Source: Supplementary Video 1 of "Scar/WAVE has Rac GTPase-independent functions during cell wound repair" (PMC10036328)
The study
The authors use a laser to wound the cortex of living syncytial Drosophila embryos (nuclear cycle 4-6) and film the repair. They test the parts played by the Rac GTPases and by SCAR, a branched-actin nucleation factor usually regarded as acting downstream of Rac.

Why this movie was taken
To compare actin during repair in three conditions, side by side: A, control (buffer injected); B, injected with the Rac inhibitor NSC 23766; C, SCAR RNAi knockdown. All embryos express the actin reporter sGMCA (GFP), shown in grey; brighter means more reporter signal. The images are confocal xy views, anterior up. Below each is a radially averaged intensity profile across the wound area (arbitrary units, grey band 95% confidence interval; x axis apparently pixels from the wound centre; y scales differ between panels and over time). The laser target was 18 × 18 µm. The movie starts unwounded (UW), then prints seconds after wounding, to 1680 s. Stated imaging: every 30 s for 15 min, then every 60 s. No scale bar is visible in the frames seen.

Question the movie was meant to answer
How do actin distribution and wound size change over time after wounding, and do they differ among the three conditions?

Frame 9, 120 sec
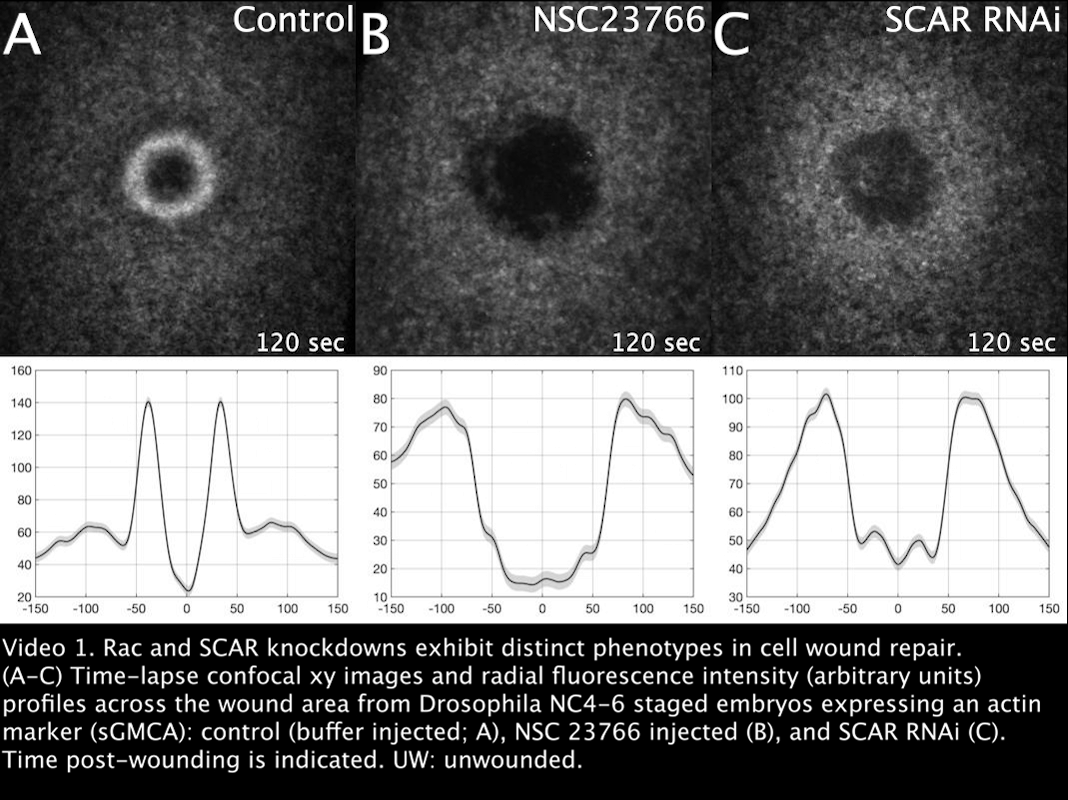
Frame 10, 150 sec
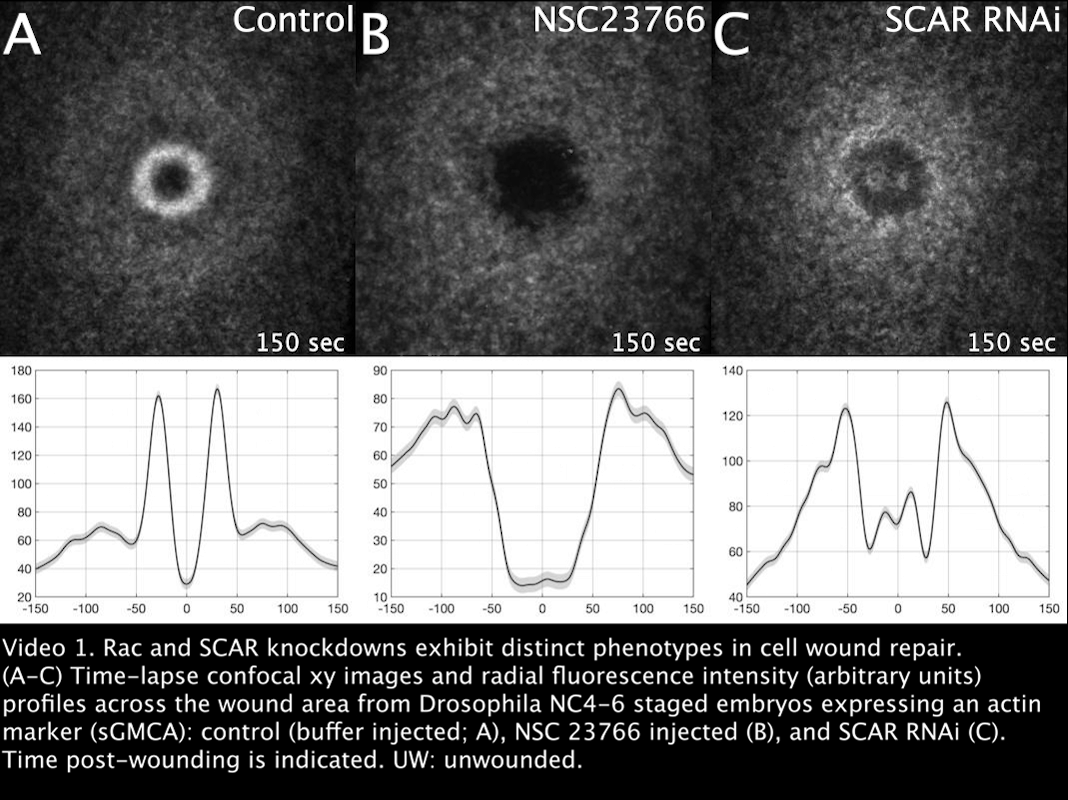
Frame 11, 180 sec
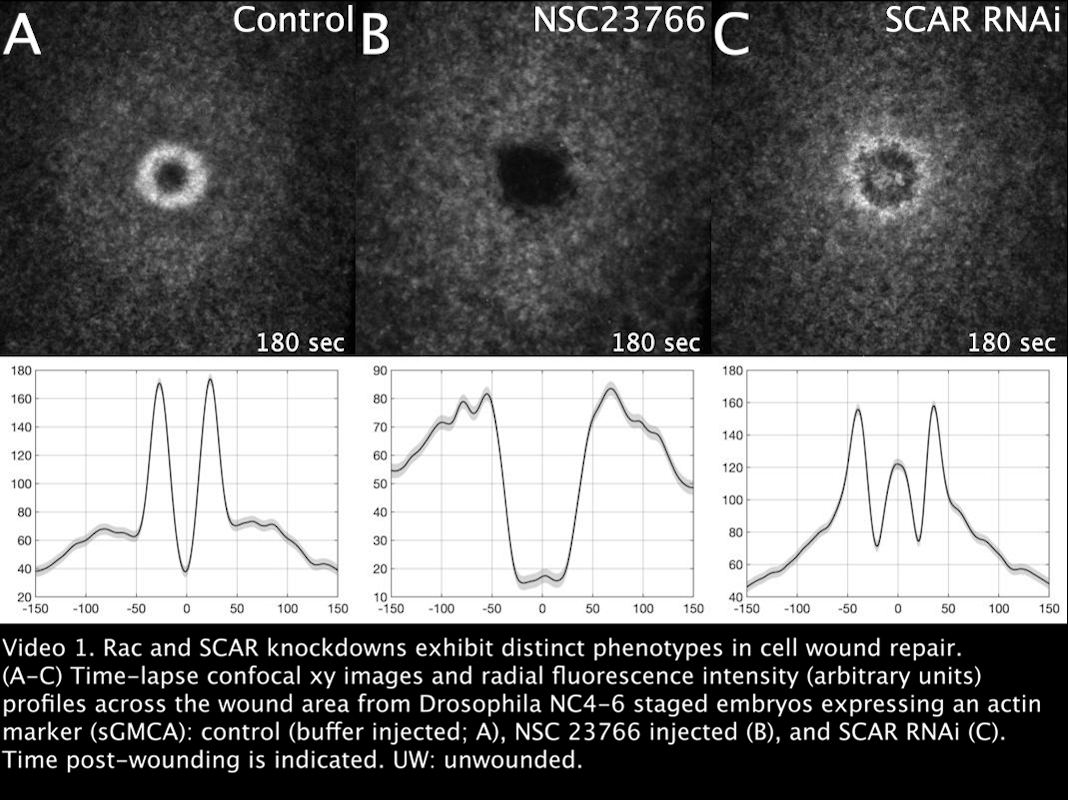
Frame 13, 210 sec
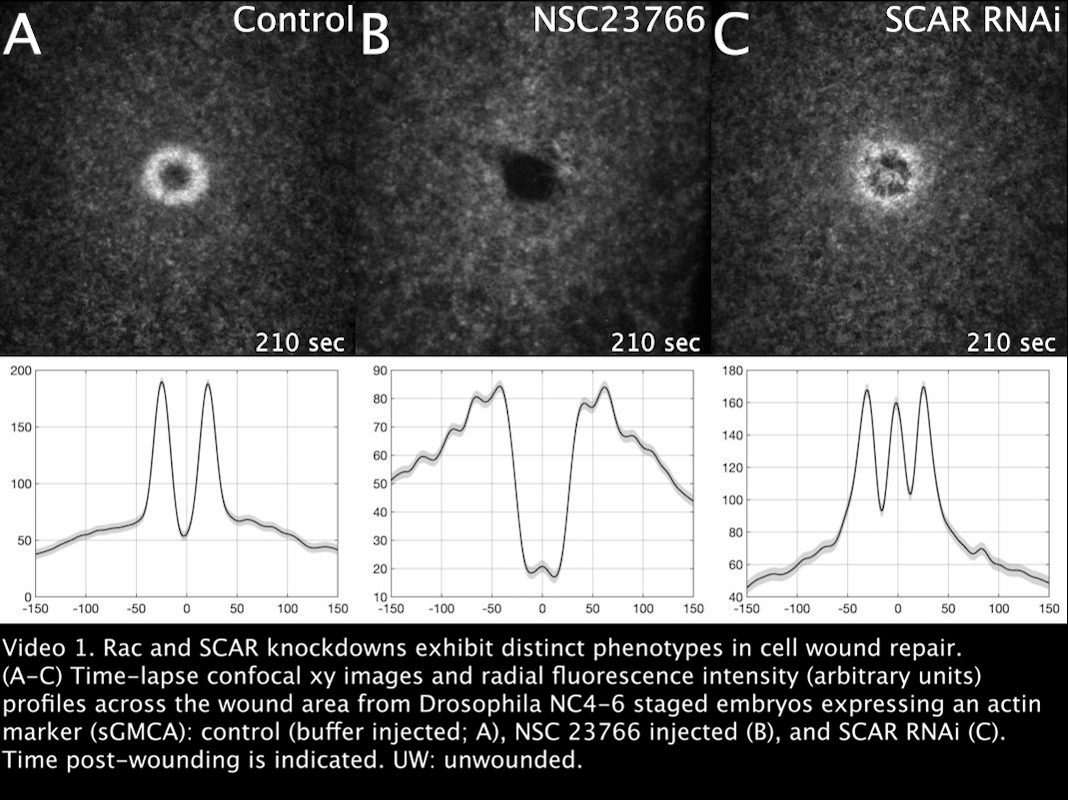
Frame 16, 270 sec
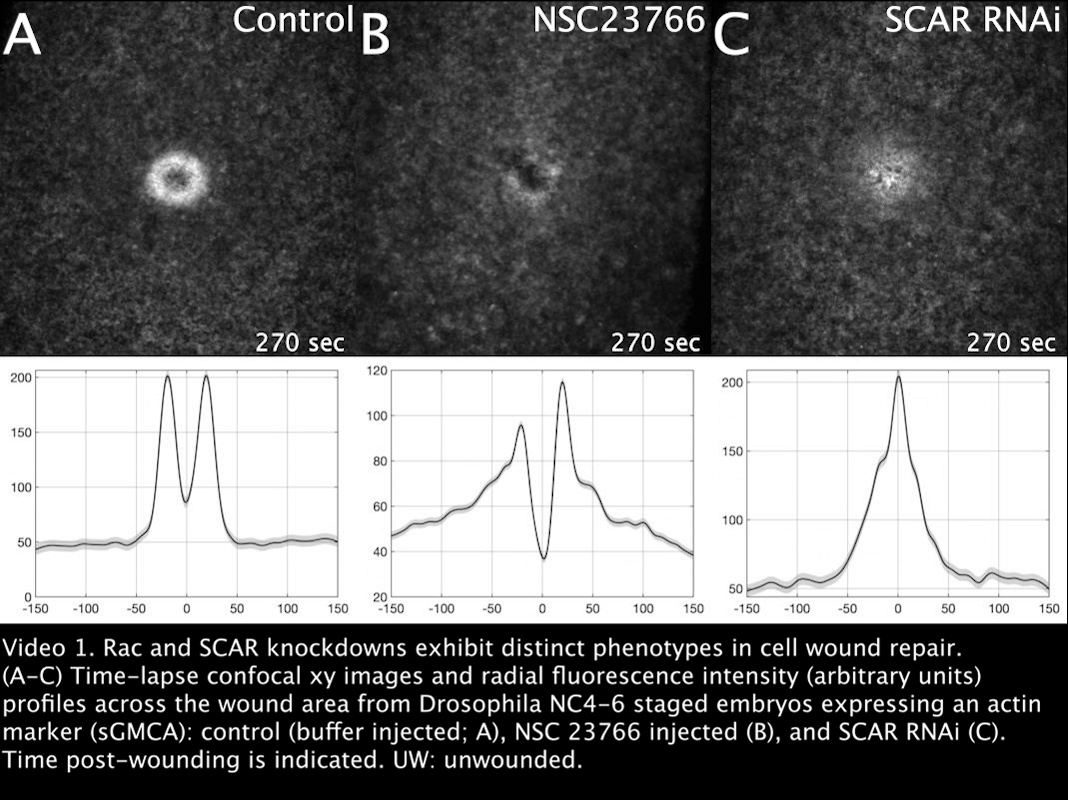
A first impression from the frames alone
With SCAR reduced, a second actin structure builds inside the wound, roughly concentric with the edge. Seen: from 120-150 s clumped actin appears in the wound centre while a dimmer annulus still separates it from the rim. At 150-180 s the cluster looks like a rough inner ring or rosette. Its central signal rises from about 42 (120 s) to 122 (180 s) and about 205 (270 s), ending above the rim. Control and NSC 23766 show nothing comparable at matching hole sizes. Inference: the gap argues against simple spill-over or inward sweeping from the rim and favours local assembly or accumulation on the plug, perhaps by formins or other Arp2/3 activators such as WASp or WASH, so SCAR may normally help confine actin to the edge. A domed plug rising into focus is the main alternative. Internal actin is known from other knockdowns in this wound model, so the novelty lies in its concentric form and timing.

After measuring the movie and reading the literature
Actin clumps inside one SCAR-depleted wound
In the one fly embryo with reduced SCAR that is shown, actin clumps appear inside the healing wound, separated from the edge by a dim band, and draw together as the hole closes; actin inside the wound is already known from many other disruptions and is also seen in a Rac-inhibited embryo in the same paper.

What could not be tested comes first: there is one SCAR RNAi embryo, no other movie, no side view, and no membrane or nucleator experiment. Where the signal lies in depth, whether it is new polymer, and what makes it are untested.

When the syncytial fly embryo's cortex is wounded, actin normally gathers in a ring at the edge and the interior stays dark. In the SCAR RNAi embryo (1 of 1) it does not; in the video's control and Rac-inhibited embryos (0 of 1 each) it does until the hole has almost closed. Faint clumps lie left of centre at 90 s, another follows on the right at 120 s, and by 150-180 s they form a loose rosette with a dim band around it. The core is 1.2 to 1.4 times brighter than the band from 150 to 240 s, and the band is found in 9 of 12 sectors at 150 s and 12 of 12 at 180 and 210 s, though in only 2 of 12 at 120 s. So the observation stands, as clumps rather than a second ring.

The interpretation stands in part. The gap excludes blur from the rim. But brightness misleads in a shrinking hole. Summed interior signal rises to about 150 s and then falls in all 324 measurement settings, while density goes on rising by less than shrinkage alone would give (1.4-fold against 1.78 from 150 to 180 s). The size of the early rise depends on the background chosen. The interior texture best matches the next frame when shrunk by about 0.8, close to the rim's contraction, but the other two panels gave no usable positive control for this test. My reading is early accumulation followed by gathering inward; carried fragments or a surface rising into focus remain possible.

A role for SCAR in keeping actin at the edge is weakened by the paper itself: a second Rac-inhibited embryo, in Fig. 2C-D, has central actin at 150-180 s and a filled centre at 240 s, with GFP-SCAR there too.

The authors display the SCAR feature in Video 1 and Fig. 3G-H but never describe it. Actin inside the wound is a known phenotype of this model: insulin pathway, Girdin, profilin, jitterbug and nullo, LDL pathway genes, and long filaments after Arp2/3 knockdown. What is left as new is SCAR as a further gene, in one embryo, with its timing and gap. Scoring the ten or more embryos the authors filmed, with xz views, would settle whether it is regular.

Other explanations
1. Surviving cortex or rim fragments carried inward and compacted (about 22%). For: patches start off-centre at 90 s and the texture contracts with the hole. Against: at 60 s the hole is nearly even and dark (core 19.5, annulus 21.7) and the sum then rises, so survival alone fails. Fragments entering between 30 s frames are not excluded.
2. Plug or deeper cytoplasm rising into focus (about 15%). For: no side view; it would look like early accumulation. Against: 17-20 um stacks were taken and Fig. 3 is captioned as projections, which would weaken a focus effect; the single control and NSC holes in the video do not do it. The video caption does not say projection, so open.
3. Blur or scatter from the rim (below 2%). Against: the dim annulus, and the control's brighter rim (192) around a core of 34 at 180 s.
4. Display scaling, noise or vitelline scoring dots (below 2%). Against: seen in pixel profiles in 12 of 12 sectors at 180 and 210 s; the clumps move inward.

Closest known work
Nearest opened: PMC7758051 (by search terms), same embryo model, reporter and lab, n at least 10 per knockdown. Actin inside the wound in jitterbug, nullo, CG1598, GstD1/2, most insulin-pathway genes, Girdin and reduced profilin; in the insulin-pathway, Girdin and profilin cases with over-expansion, as here. Differs: other genes; closure delayed rather than fast.
PMC9497110 (opened by search terms): Arp2/3 knockdown gives no edge ring but unusually long linear filaments within the wound. Nearest in mechanism. Differs: no gap or timed clumps in the passage. Its source, Hui et al. 2022 bioRxiv, was not found in the open set, so SCAR interior actin there is unknown.
PMC12924074 (opened by search terms; later than the source): jeb and LpR2 knockdowns have a thin weak ring plus F-actin inside the wound, close to SCAR RNAi ring values (width 3.43 um, intensity 1.34). Different genes.
PMC8509258 (opened by search terms): passages do not bear on it.
PMC10036328: source.
Left as new: only SCAR as the gene, in one embryo, plus the timing and the dim gap.

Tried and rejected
Rim blur: rejected by the dim annulus and by control. A true inner ring: rejected, a few clumps. Central rise from 42 to 205 as continuing build-up: rejected after 150 s. SCAR specificity from an empty NSC hole: rejected by Fig. 2C-D. A fixed fold for the early rise: rejected, floor-dependent.
Results against or uninformative: shrinking-texture test fails in NSC (0.41 unrotated, rotated up to 0.54; hole nearly empty) and is not diagnostic in control (0.93 unrotated, rotated up to 0.93; symmetric ring), so it has no independent positive case. No dip majority at 120 s (2 of 12). The sector dip count alone is not specific: it reached 12 of 12 in NSC and 7 of 12 in control at 30 s, when the holes were flat (core/annulus 1.00 and 0.99), and 8 of 12 in NSC at 60 s; it is used only together with core/annulus above 1.2.

